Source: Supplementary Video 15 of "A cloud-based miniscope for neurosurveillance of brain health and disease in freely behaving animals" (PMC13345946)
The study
The authors built a head-mounted miniature microscope, run over the internet, that images the cortex of freely moving mice for a day or more with several kinds of contrast. They used it in healthy mice, a seizure model and a brain tumour model.

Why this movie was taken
GFP-labelled GL261 mouse glioma cells were injected into the brain of a C57BL/6J mouse (M6) under a cranial window. This is the later of two imaging periods, about days 8-9 after injection (one figure legend says day 7). Three panels show the same region: a, 'Tum', GFP fluorescence (green); b, 'Vasc', reflected green light, absorbed by haemoglobin so blood vessels look dark; c, 'CBF', blood flow from laser speckle, noise-suppressed (blue low, red high, relative units). Images were probably averaged over 5 min. The printed clock (h:min) runs for about 24 h. Scale bar 300 µm.

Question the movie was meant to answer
How do the tumour-cell signal, the vessels and the blood flow in this region behave over a day at this stage?

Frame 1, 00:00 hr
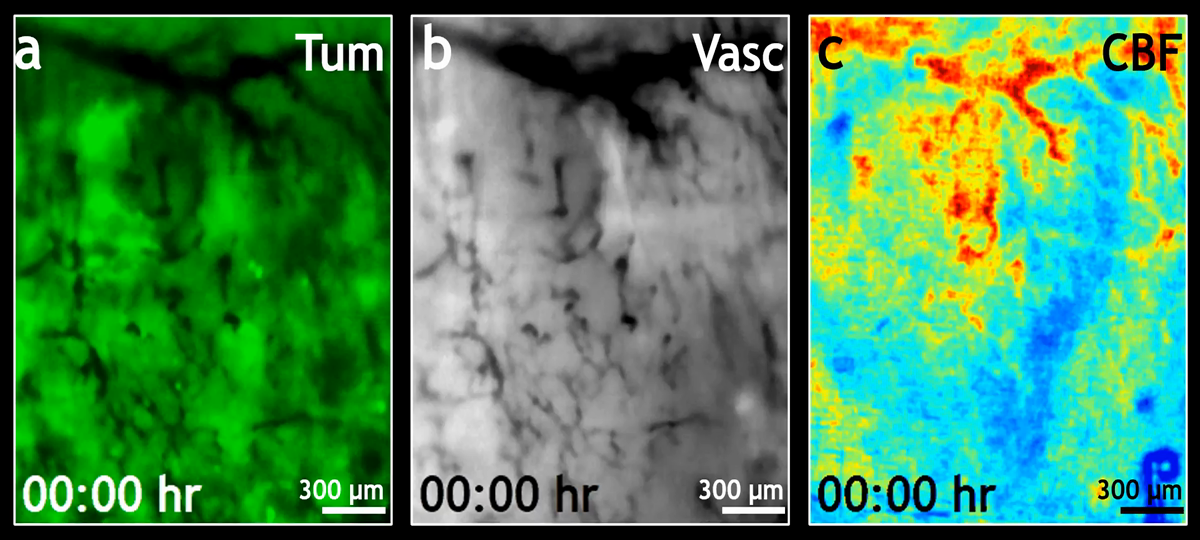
This mouse cortex hosts a growing glioma fed by a living circulation. Normally, pial arteries send blood down penetrating arterioles into capillaries, and veins drain it back to the surface. GL261 cells divide, invade and use existing vessels; in other work, this tumour also drives VEGF-dependent growth of winding, leaky, unevenly perfused vessels. The day-long recording asks whether tumour signal, vessel layout and flow change together, and whether flow varies faster than structure.

About a week after implantation, the GFP signal is already widespread but patchy, suggesting an established tumour, although blurred light from depth and autofluorescence hide its margin. A large branching surface vessel, probably a vein given its width and strong haemoglobin absorption, crosses one edge and carries fast flow. Beyond it, the tissue holds short, kinked, looping segments, some ending in dark spots where vessels probably dive; these fit tumour remodelling, but one frame cannot show that they are new.

Perfusion is uneven. Relative flow is high in a patch beside the large vessel, where GFP is dim and the tissue looks darker. Blood there may be absorbing GFP light, so dimness need not mean fewer tumour cells. A long low-flow band matches no single dark vessel and may be poorly perfused tissue, or reflect altered scattering.

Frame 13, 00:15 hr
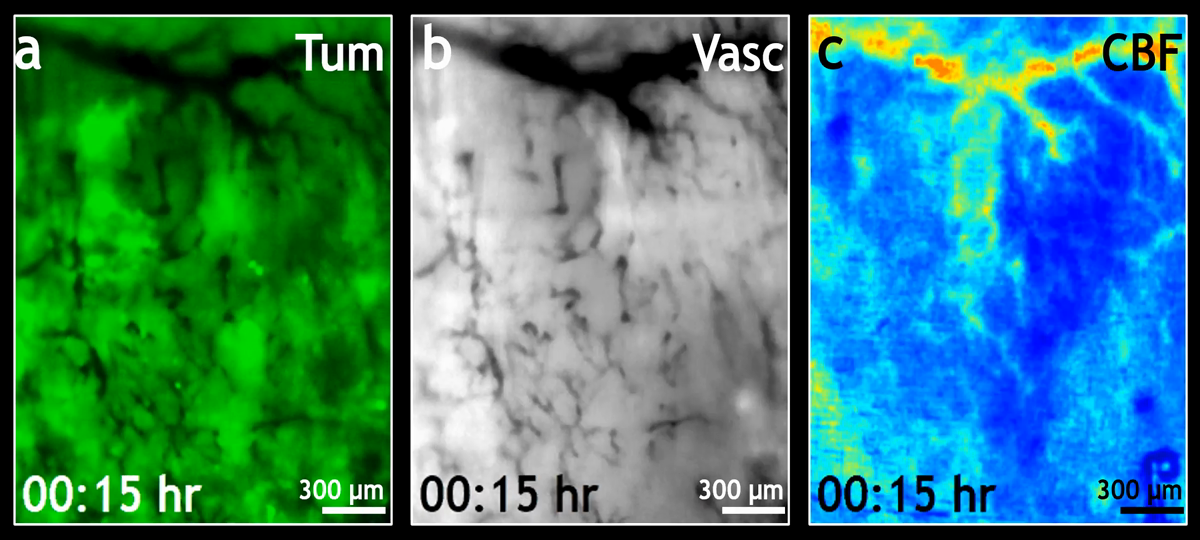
The tissue's blood supply falls within minutes while the tumour stays put, the first sign that flow here varies faster than structure. Relative flow rises slightly by 00:05, then drops by 00:10 and further by 00:15, in the large surface vessel and the tissue together. A drop this broad points to a shared cause: arteriolar constriction or lower blood pressure as the mouse's arousal or activity changes, or perhaps recovery from handling. Less head motion could also lower the speckle signal, and no behaviour is shown.

The tissue also reflects more green light, and one dark vessel end shrinks and fades. Both fit less blood in the tissue, though illumination or focus could contribute.

The regional ranking largely persists: the patch beside the large vessel remains better perfused, while the low-flow band merges into a broader poorly perfused area. Local vessel supply probably sets that pattern, with a shared influence scaling it. GFP and vessel layout barely change, as expected, since tumour growth and vessel remodelling take hours to days.

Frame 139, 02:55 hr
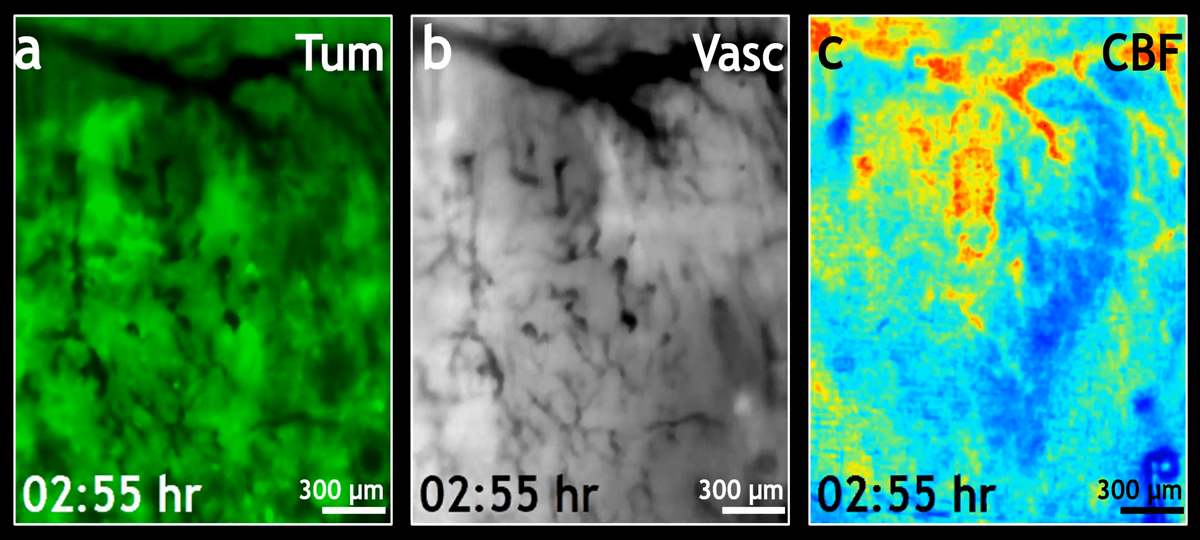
The circulation feeding this tumour stays mostly low, broken by brief pulses, until a larger surge at 02:55. Relative flow partly recovers by 00:40, falls by 01:05, partly rises at 01:35, is low again by 02:00 and, after more small pulses, climbs through 02:50 to 02:55. This repeated return argues against one-way recovery from handling and favours shifting arousal or activity acting through upstream arterioles or blood pressure, although head motion could still add to the speckle signal.

At the higher-flow points the tissue also absorbs more green light, consistent with greater blood volume. The band stays lowest even at 02:55, yet it has risen by about two thirds from its 02:00 level while the better-supplied patch nearly doubles. A shared drive therefore reaches both; local supply mainly sets how much each receives.

The vessel end that faded at 00:15 refills by about 00:25 and stays dark through later low-flow periods. Its earlier fading therefore was not simply a readout of regional flow; local red-cell filling, slow flow or focus may explain it. Most vessels keep their layout, and GFP shows no clear spread, giving no sign of rapid tumour growth.

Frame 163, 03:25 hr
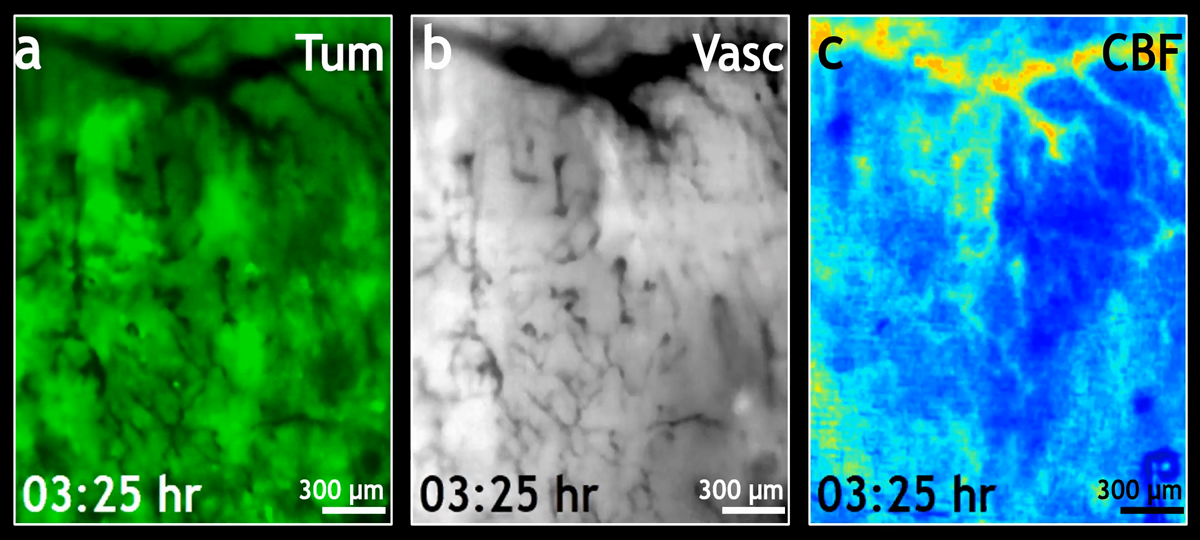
The circulation holds its high-flow state for about 25 minutes, then drops abruptly. Relative flow stays high through 03:20, with a modest rise around 03:10, and by 03:25 it has fallen in the large vessel, the well-perfused patch and the surrounding tissue. A held state that ends within about one 5-minute step probably reflects a switch in the animal's state, such as from active to quiet, acting through arteriolar tone or blood pressure. A stop in head motion could produce part of the drop.

The tissue reflects more green light at the same step, and GFP brightens slightly; both fit less haemoglobin absorbing light, so this is not evidence of tumour growth. The poorly perfused band again broadens beside the patch, while the large vessel remains among the fastest paths.

The vessel end that faded earlier shrinks slightly by 03:20, then fades clearly in both the haemoglobin and GFP views. Neighbouring vessels stay sharp, which makes focus a weaker explanation and fewer red cells locally more likely. Because it stayed dark through other low-flow periods, regional flow is probably only one influence on its filling.

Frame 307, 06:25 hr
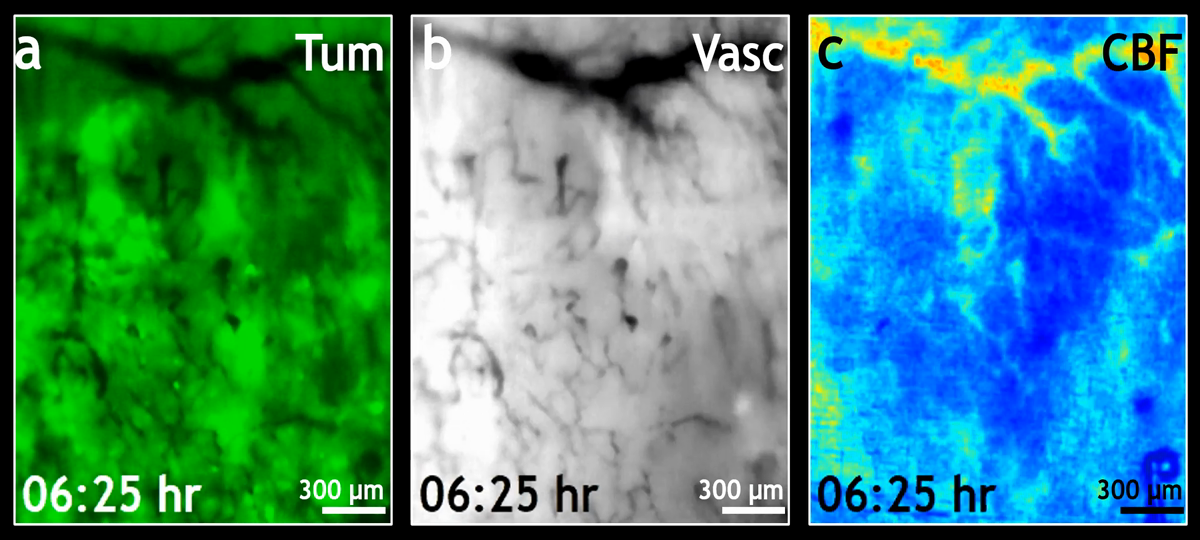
The circulation is mostly low again but keeps producing short whole-field pulses, the largest around 04:30. Relative flow rises briefly at 04:05, climbs from about 04:20 to a peak at 04:30 and is low again by 04:55. Afterwards it stays low apart from single-step pulses at 05:10, 05:50 and 06:15, which lift the large vessel, patch and band together. At 04:30 the patch and the band each reach nearly twice their preceding low, so the band answers the shared drive in proportion while staying the least supplied. Quiet wakefulness with brief stirrings could produce this pattern. Sleep is a less simple explanation, because in head-fixed mice sleep raised cortical blood volume and dilated arterioles (PMC7758068); behaviour is not shown here.

The vessel end that faded at 03:25 is faintest around 03:35, darkens again by 03:55, is dark at the 04:30 peak and is dark again at 06:25 despite low regional flow. Higher flow may have refilled it, with red cells then lingering in a slow segment. Its repeated return at one site fits refilling better than fresh bleeding.

By 06:25 several neighbouring kinked segments look thinner and paler, and the tissue reflects more green light, consistent with less blood there, though illumination or focus may contribute. The GFP pattern keeps its layout, with no clear sign of spread.

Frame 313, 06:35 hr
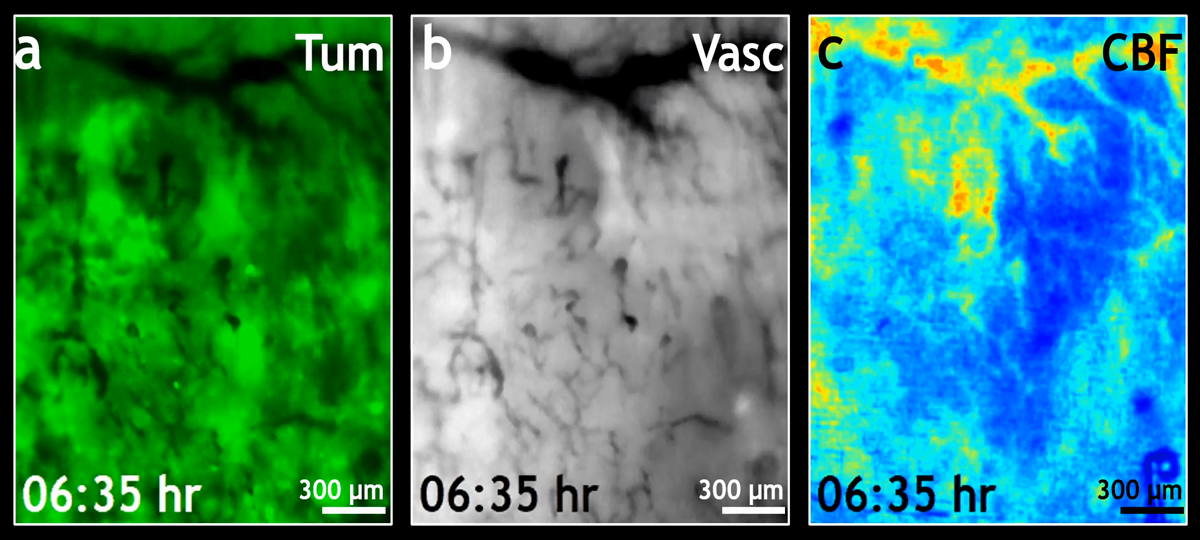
The low-flow state ends and blood supply begins to rise within one 5-minute step. Relative flow stays low, or dips slightly, at 06:30, then by 06:35 is about a quarter higher across the field, in the large vessel, its branches, the well-perfused patch and the surrounding tissue. This is a smaller step than the drop at 03:25, and flow is still well below the level held before that drop. The mouse has probably changed state, perhaps starting to move, with arterioles dilating or blood pressure rising. Motion could inflate the speckle signal.

The patch gains most, by about two fifths, against about a fifth in the dark band and an eighth in the large vessel. A uniform motion effect would not easily explain that unevenness.

The tissue absorbs more green light and GFP dims slightly, consistent with more blood rather than tumour loss. The darkening begins slightly by 06:30, before flow rises, so illumination may contribute. The main kinked vessel in the patch darkens a little, the variable vessel end stays dark throughout, and the vessel and GFP layouts hold.

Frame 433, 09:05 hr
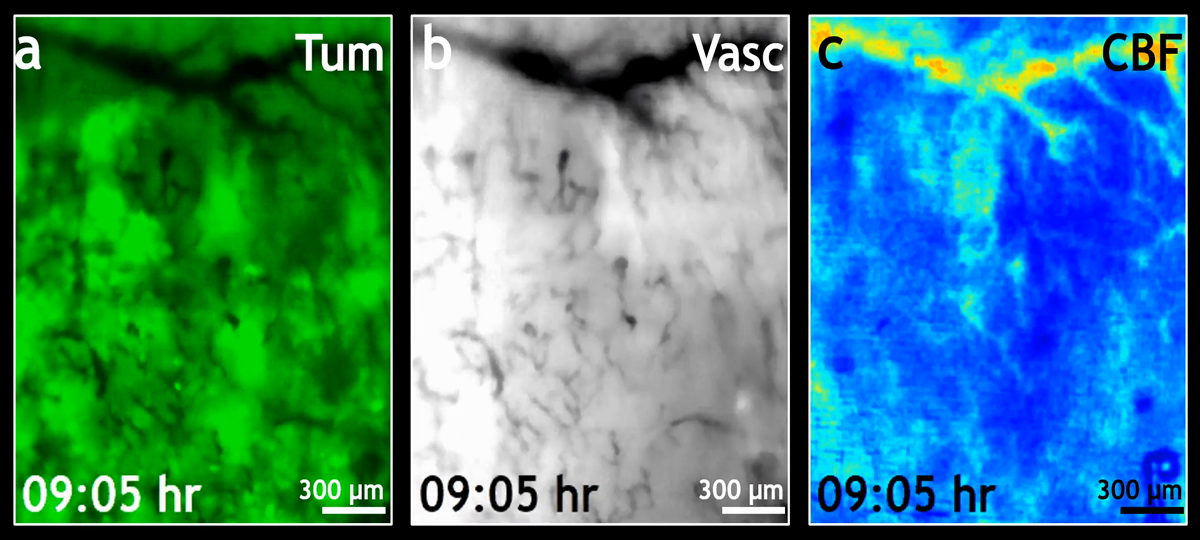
The circulation completes one large surge and mounts a second, and the vessels inside the best-supplied tissue fill with both. Relative flow climbs over about 15 minutes to a peak at 06:50-06:55, eases by 07:00 and is low by 07:20. Short pulses follow at 07:30 and 07:45; flow is lowest around 08:20, peaks again at 08:40 and, after a brief partial rebound, is low by 09:05. The uneven spacing fits changing arousal or activity better than a fixed vascular rhythm, although head motion could still add to the peaks. The tissue darkens at both peaks and pales afterwards, again tracking blood volume. The poorly perfused band roughly doubles its flow at each peak, as the patch does, so blood reaches it freely relative to its low starting level.

The main kinked vessel in the patch darkens over about three times its former area at the first peak, shrinks, then swells again at the second. This reversible change fits red-cell filling or dilation.

Beside the variable vessel end, a curved segment is faint at 07:00 but distinct at 07:50 and 08:15, when regional flow is low, then pales by 09:05. An existing channel probably filled with red cells and partly cleared; this is fast for new vessel growth, though a small focus shift could contribute. The GFP layout holds, with no clear tumour spread.

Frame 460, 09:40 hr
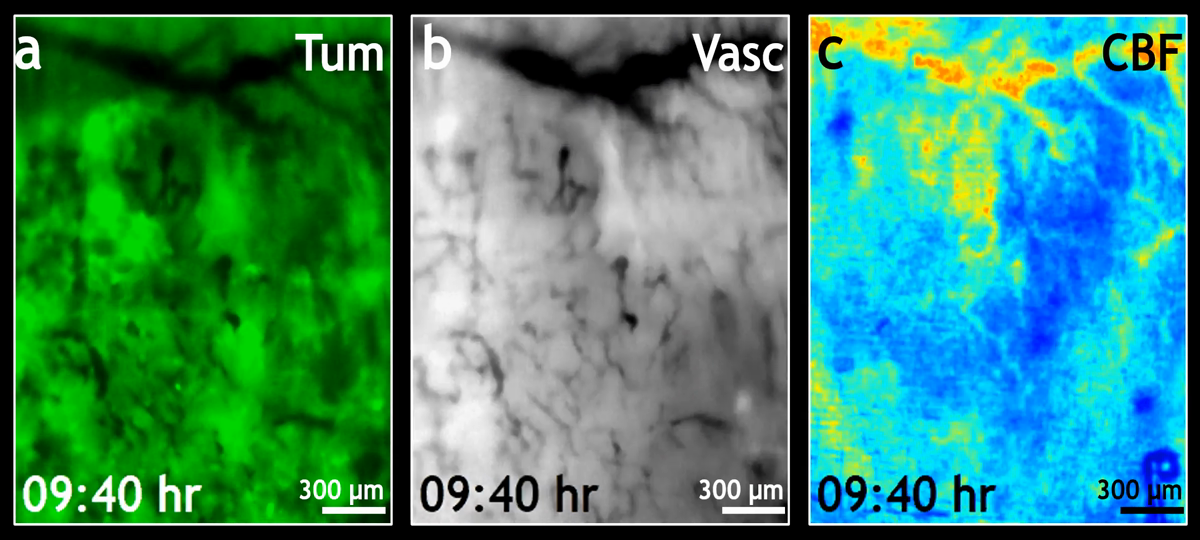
The circulation rises through small pulses before reaching a moderate high. Relative flow dips slightly at 09:10, pulses at 09:15 and 09:25, falls back at 09:30, then climbs through 09:35 to 09:40, still below the 08:40 peak. The mouse may have stirred briefly before a longer change of state, with arterioles relaxing or blood pressure rising each time, though head motion could contribute.

Both the patch beside the large vessel and the poorly perfused band take part. By 09:25 the patch is about two fifths above its low and the band about a third; at 09:40 they are up by about two thirds and a half. The patch therefore gains somewhat more, perhaps because its feeding path has lower resistance, but no clear order separates them.

By 09:40 the tissue absorbs most green light and GFP dims, fitting greater blood volume. The main kinked vessel in the patch, the variable vessel end and its curved neighbour stand out more darkly, probably through fuller red-cell filling. A hooked segment between patch and band does the opposite: it shows at 09:25-09:35 and has faded at 09:40, so filling differs between neighbouring vessels. The GFP pattern holds.

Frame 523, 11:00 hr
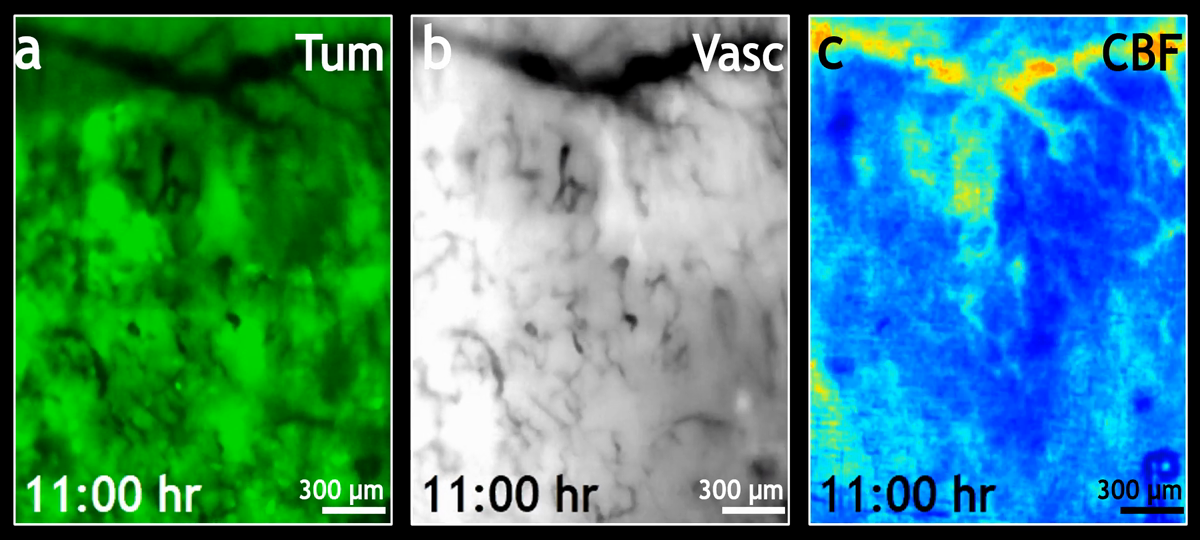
The circulation lets the 09:40 high decay, then mounts a larger surge that swells the main kinked vessel in the patch for the first time on this scale. Relative flow falls to a low at 10:05-10:10, jumps within one 5-minute step by 10:15, peaks at 10:30, eases at 10:45 and is low by 11:00. This rise and fall probably follows arousal or activity through arteriolar tone or blood pressure, with head motion possibly adding to the peak.

The kinked vessel's dark area roughly trebles by 10:30, about twice its extent in any earlier surge, then falls back, though it stays larger at 11:00 than in earlier low states. Dilation or red-cell filling of an existing path is likely, since most of the change reverses within half an hour. The patch gains most and at the peak matches the large vessel; the band rises in proportion but remains the least supplied. The tissue absorbs most green light and GFP dims slightly, then both reverse, fitting blood volume rather than tumour loss.

The variable vessel end also darkens with the 10:30 peak and pales by 11:00. A hooked segment between patch and band, faint at 09:40, shows at 10:45 and again at 11:00, so it fills intermittently and not simply with regional flow. The GFP layout otherwise holds.

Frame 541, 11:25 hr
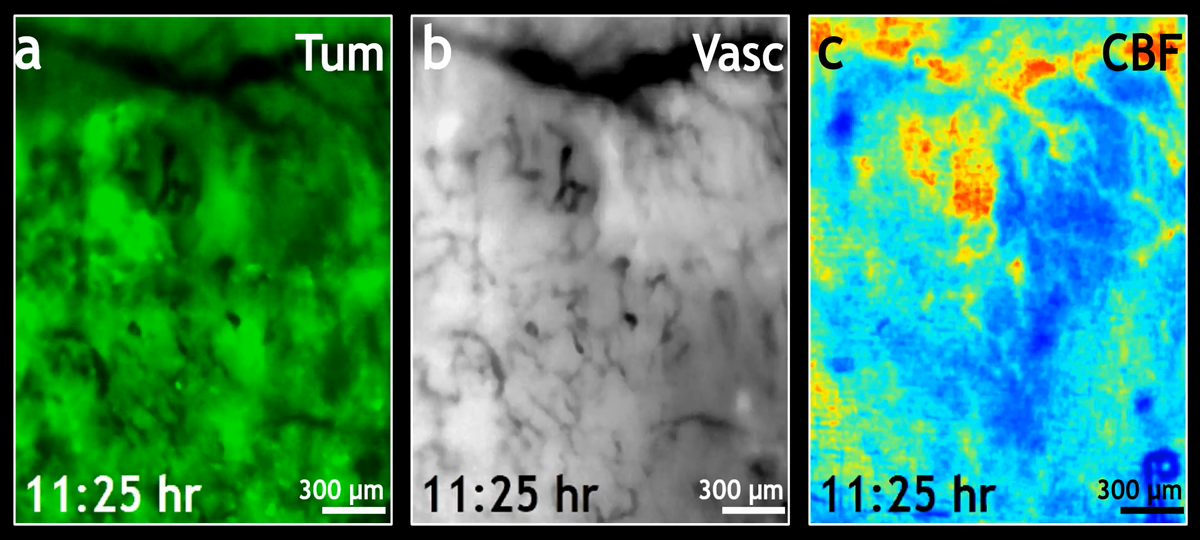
The circulation makes a small pulse and then a larger rise, repeating the uneven start seen before the 09:40 high. Relative flow rises modestly through 11:10, falls back by 11:15, then recovers at 11:20 and reaches a moderate high at 11:25, well below the 10:30 peak. The mouse may stir briefly before a longer change of state, with arterioles relaxing or blood pressure rising each time, though head motion could contribute and no behaviour is shown.

The patch gains about a third in the first pulse and the poorly perfused band somewhat less; in the second rise both go further, the patch again more. The band stays lowest but is not unresponsive, so shared drive and unequal local supply both seem to act.

The main kinked vessel's dark area follows the same two steps and nearly doubles by 11:25, fitting fuller red-cell filling or dilation. The tissue absorbs more green light and GFP dims, again fitting greater blood volume rather than tumour loss. The hooked segment is distinct at 11:10 but has largely faded by 11:25, while the dark vessel ends persist; rising flow may have cleared one and not the others. The GFP layout holds.

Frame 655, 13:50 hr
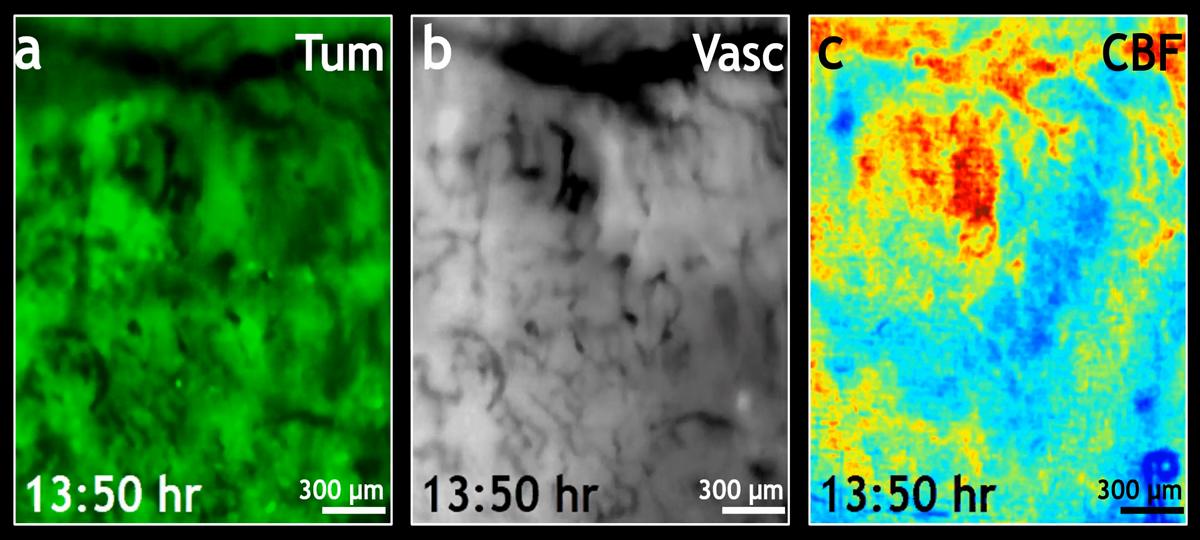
The circulation moves into a long high state, and the main kinked vessel in the best-supplied tissue enlarges with it. After a brief return to low flow at 11:30-11:35, relative flow steps up at 11:40, climbs with small swings to a peak at 13:00-13:05, eases at 13:25 without nearing earlier lows, and is high again at 13:50. A long active period could sustain this through relaxed arterioles or raised pressure, though motion may add to the signal. The patch now carries relative flow at or above that of the large vessel, a reversal of their usual ranking, while the poorly perfused band rises in proportion and remains lowest.

The kinked, looping vessels darken and thicken progressively from about 11:40. An upper link becomes continuous, gaps in the loop partly close, and the dark area more than doubles from 11:35 to 13:00. They stay dark through the 13:25 dip, so this is not simply momentary flow. Dilation and red-cell filling of existing channels seem likely; slight leakage or a focus shift is possible. GFP dims there, fitting absorption by blood.

Nearer the band, the variable vessel end pales until about 12:55 and then darkens again by 13:00, while regional flow is high at both times, so its filling again follows local conditions. The GFP layout otherwise holds.

